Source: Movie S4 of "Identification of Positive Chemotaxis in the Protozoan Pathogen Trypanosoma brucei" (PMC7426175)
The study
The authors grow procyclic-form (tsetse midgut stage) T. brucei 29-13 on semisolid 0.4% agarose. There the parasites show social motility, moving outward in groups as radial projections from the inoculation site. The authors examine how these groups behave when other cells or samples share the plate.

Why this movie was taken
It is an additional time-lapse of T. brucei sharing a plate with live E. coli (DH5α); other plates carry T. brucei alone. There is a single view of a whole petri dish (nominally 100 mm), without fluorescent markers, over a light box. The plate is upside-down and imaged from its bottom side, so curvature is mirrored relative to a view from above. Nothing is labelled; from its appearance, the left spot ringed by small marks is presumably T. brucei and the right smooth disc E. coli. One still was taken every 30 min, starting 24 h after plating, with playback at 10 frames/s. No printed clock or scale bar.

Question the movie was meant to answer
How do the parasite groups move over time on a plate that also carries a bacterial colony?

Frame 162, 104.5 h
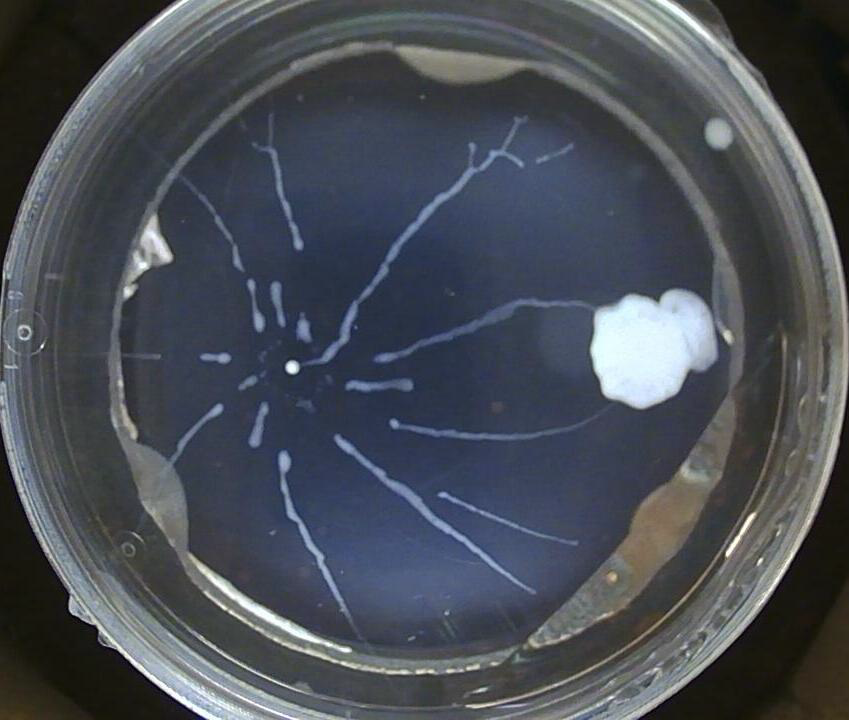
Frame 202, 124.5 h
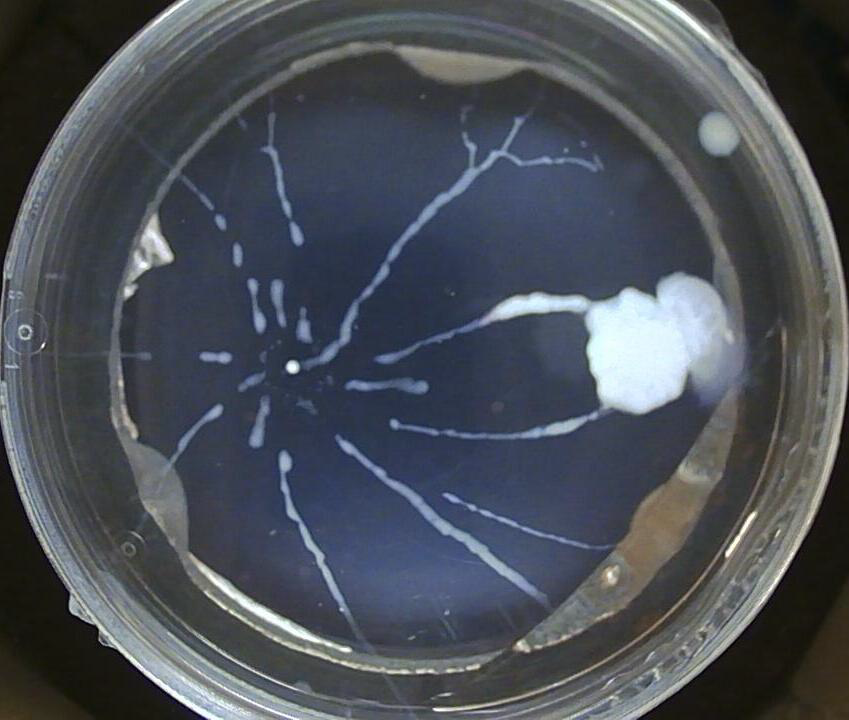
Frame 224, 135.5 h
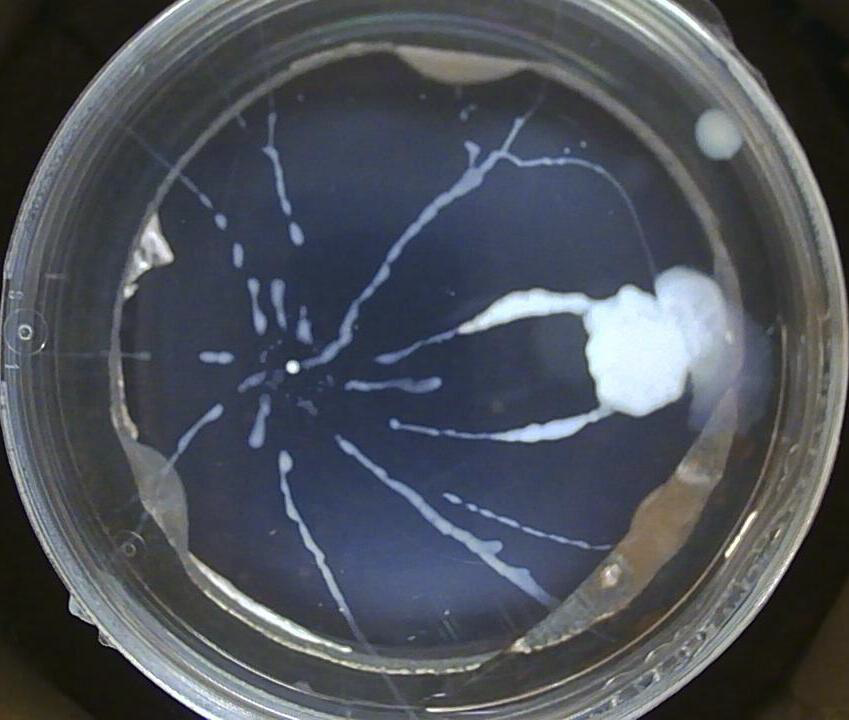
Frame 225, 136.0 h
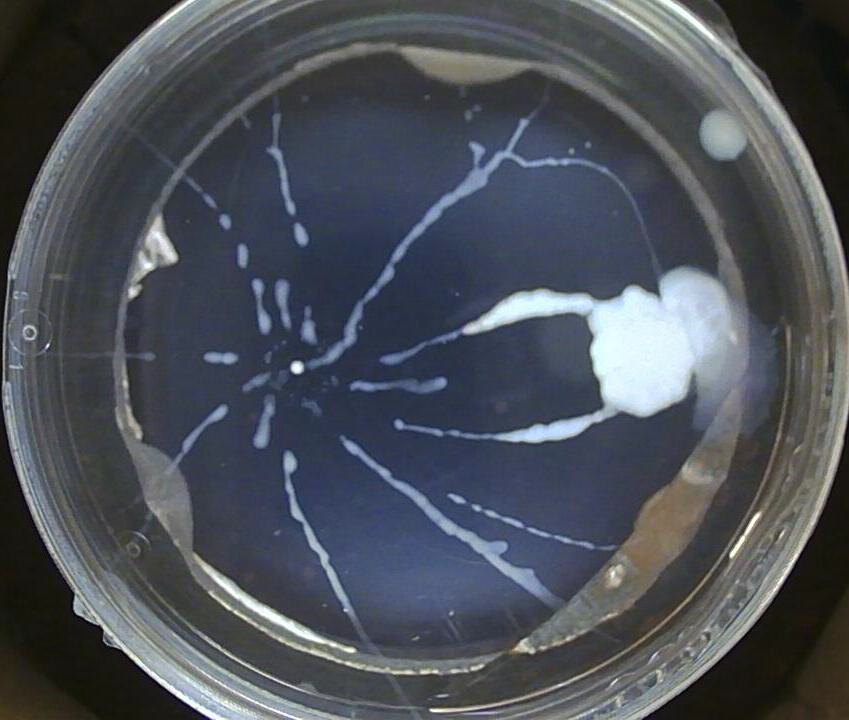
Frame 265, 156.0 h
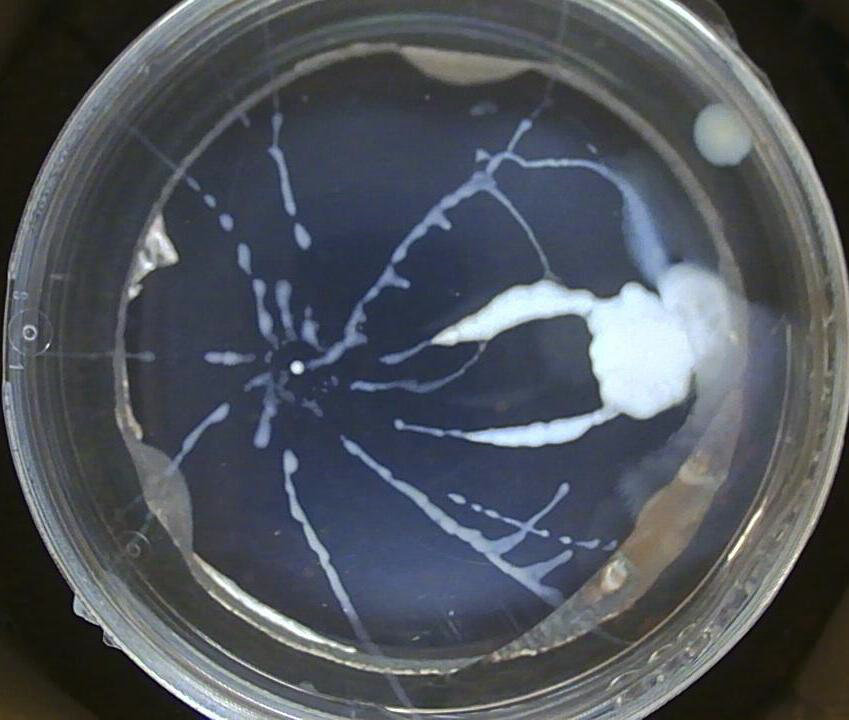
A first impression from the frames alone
Contacted columns turn opaque from within, leaving a thin neck at the colony: possible bacterial hitchhiking in parasite tracks. Frames: the upper column becomes patchy by about 111 h and the lower at about 118-124 h. In the lower one, opacity starts away from the colony while the neck next to it stays thin through at least 142 h. The boundary then moves toward the inoculation site, opposite to the parasites' original advance. Most untouched columns stay faint. Inference: bacteria enter the column fluid, are carried inward by flagellar flow or on cells, and multiply where nutrients are less depleted. Parasite crowding or death triggered by contact would also add opacity.

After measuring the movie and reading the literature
Parasite tracks whiten first away from bacterial colony
In four of four measured parasite columns that were the first to reach a main E. coli colony, the column later turned white first about half a centimetre from the colony rather than at the contact point, probably because bacteria had entered the track, although how they got there was not tested.

The mechanism the first reader proposed, bacteria hitchhiking on parasites, could not be tested: no movie labels the bacteria or samples the track. What can be tested is where and when the tracks turn white.

In S4, the two columns that first touch the E. coli colony whiten first about 50 px away from it (roughly 5 mm, scale inferred): the upper at 104.5 h, the lower at 114 h. The stretch beside the colony follows 4-8 h later. Whitening also moves toward the inoculation site at about 4 px/h, far faster than the colony edge (kymographs a check, numbers). The neck fills late but stays thinnest to frame 247. On the second E. coli plate, S2, both measured primary columns start 60-66 px away. That is four of four. The lag from contact is about 13-14 h in S4 and 29-30 h in S2. Plates without E. coli show no such band, and three uncontacted S4 columns brighten only slightly.

It is not a rule for every contact. An S4 side branch reaching the white band whitened from the contacted end, and the column reaching the satellite lobe showed no distinct remote start. One S2 branch whitened far end first but joins an already white column.

The white material is most likely bacteria. The authors say bacteria advance along projections (Fig. 1C), the signal grows faster than parasites divide (rough fits), and other columns turn toward it.

Why it starts inland is inferred. Bacteria may spread along the track below visibility and then multiply unevenly. Equally, a continuous but thin layer in the narrow neck may simply look empty; brightness cannot separate depth from density. Bacterial swimming, parasite-driven flow, carriage on cells and capillary flow all remain open. S5 and S6 cover first contact only, and S6 showed no bright material moving back, a weak test.

Fig. 2B shows one white and two faint columns touching a colony at one time point; Fig. S3 shows S4 itself but plots only tip movement. The passages I read do not describe the remote start, the neck or the lag. Backward travel of bacteria along fungal hyphae is the nearest opened parallel. This is a reproducible added detail to a published event, in primary columns on two plates. Labelled bacteria and early sampling of neck and band would decide the cause.

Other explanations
1. A bacterial front continuous from the edge, with the neck too thin or shallow to look white: ~28%. For: columns are thinnest at the tip; S2 opacity starts in the swollen stretch; the S4 side branch fills from the contacted end. Against: in the S4 lower column the parasite track is brightest at s<120, yet onset is at s=180. Brightness cannot separate thickness from density, so this rival overlaps with the best explanation.
2. Parasite crowding or death: ~5%. For: opacity first follows the old track. Against: growth faster than parasites divide, attraction of other columns, authors' identification. Not tested directly.
3. Contaminant in S4: ~3% for these two bands; the same pattern occurs in S2. The film in the lower right and at the NE lobe may well be a contaminant or different growth.
4. Edge halo, ghost or plate shift: <2%.
5. Nutrient depletion or acid near the colony dims the neck: possible contributor, untested.

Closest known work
Nearest: PMC7426175 (source, opened): same event; says bacteria advance along projections. Left as new: remote-first opacity in 4/4 primary columns, the late-filling neck, the lags and the inward front speed.
PMC6061471 (opened): flagellated Paraburkholderia migrate 'backward' along fungal hyphae. Same: bacteria use another organism's track against its growth. Differs: fungus in soil, no remote-first opacity.
PMC8807625 (opened at bacteria passages): trypanosome pH taxis; cites bacterial colonies as attractants only.
Abstracts only: PMC12376047 (bacterium hitchhiking on gliding Cellulophaga), PMC12599307 (non-swarmer ranging with Paenibacillus), PMC7574024 (B. subtilis along Aspergillus), PMC6470179 (swimmer-driven long-range flow in bacterial colonies).
Eight searches found no other report of bacteria spreading through trypanosome projections.

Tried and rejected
Red/blue ratio as a bacterial signature: overlaps with parasite columns, not diagnostic. Absolute brightness against S1/S3: not diagnostic. Automatic tip tracking: noisy, contact read by eye. S6 axis brightness: values inside the projection fell, no bright material seen moving in, but ~20 min of bulk brightness cannot detect sparse bacteria. Remote start as a universal rule: rejected, 2 S4 tracks whiten from the contacted end. One S4 inner-branch path missed the column and was discarded; the NE path is usable only near the lobe.

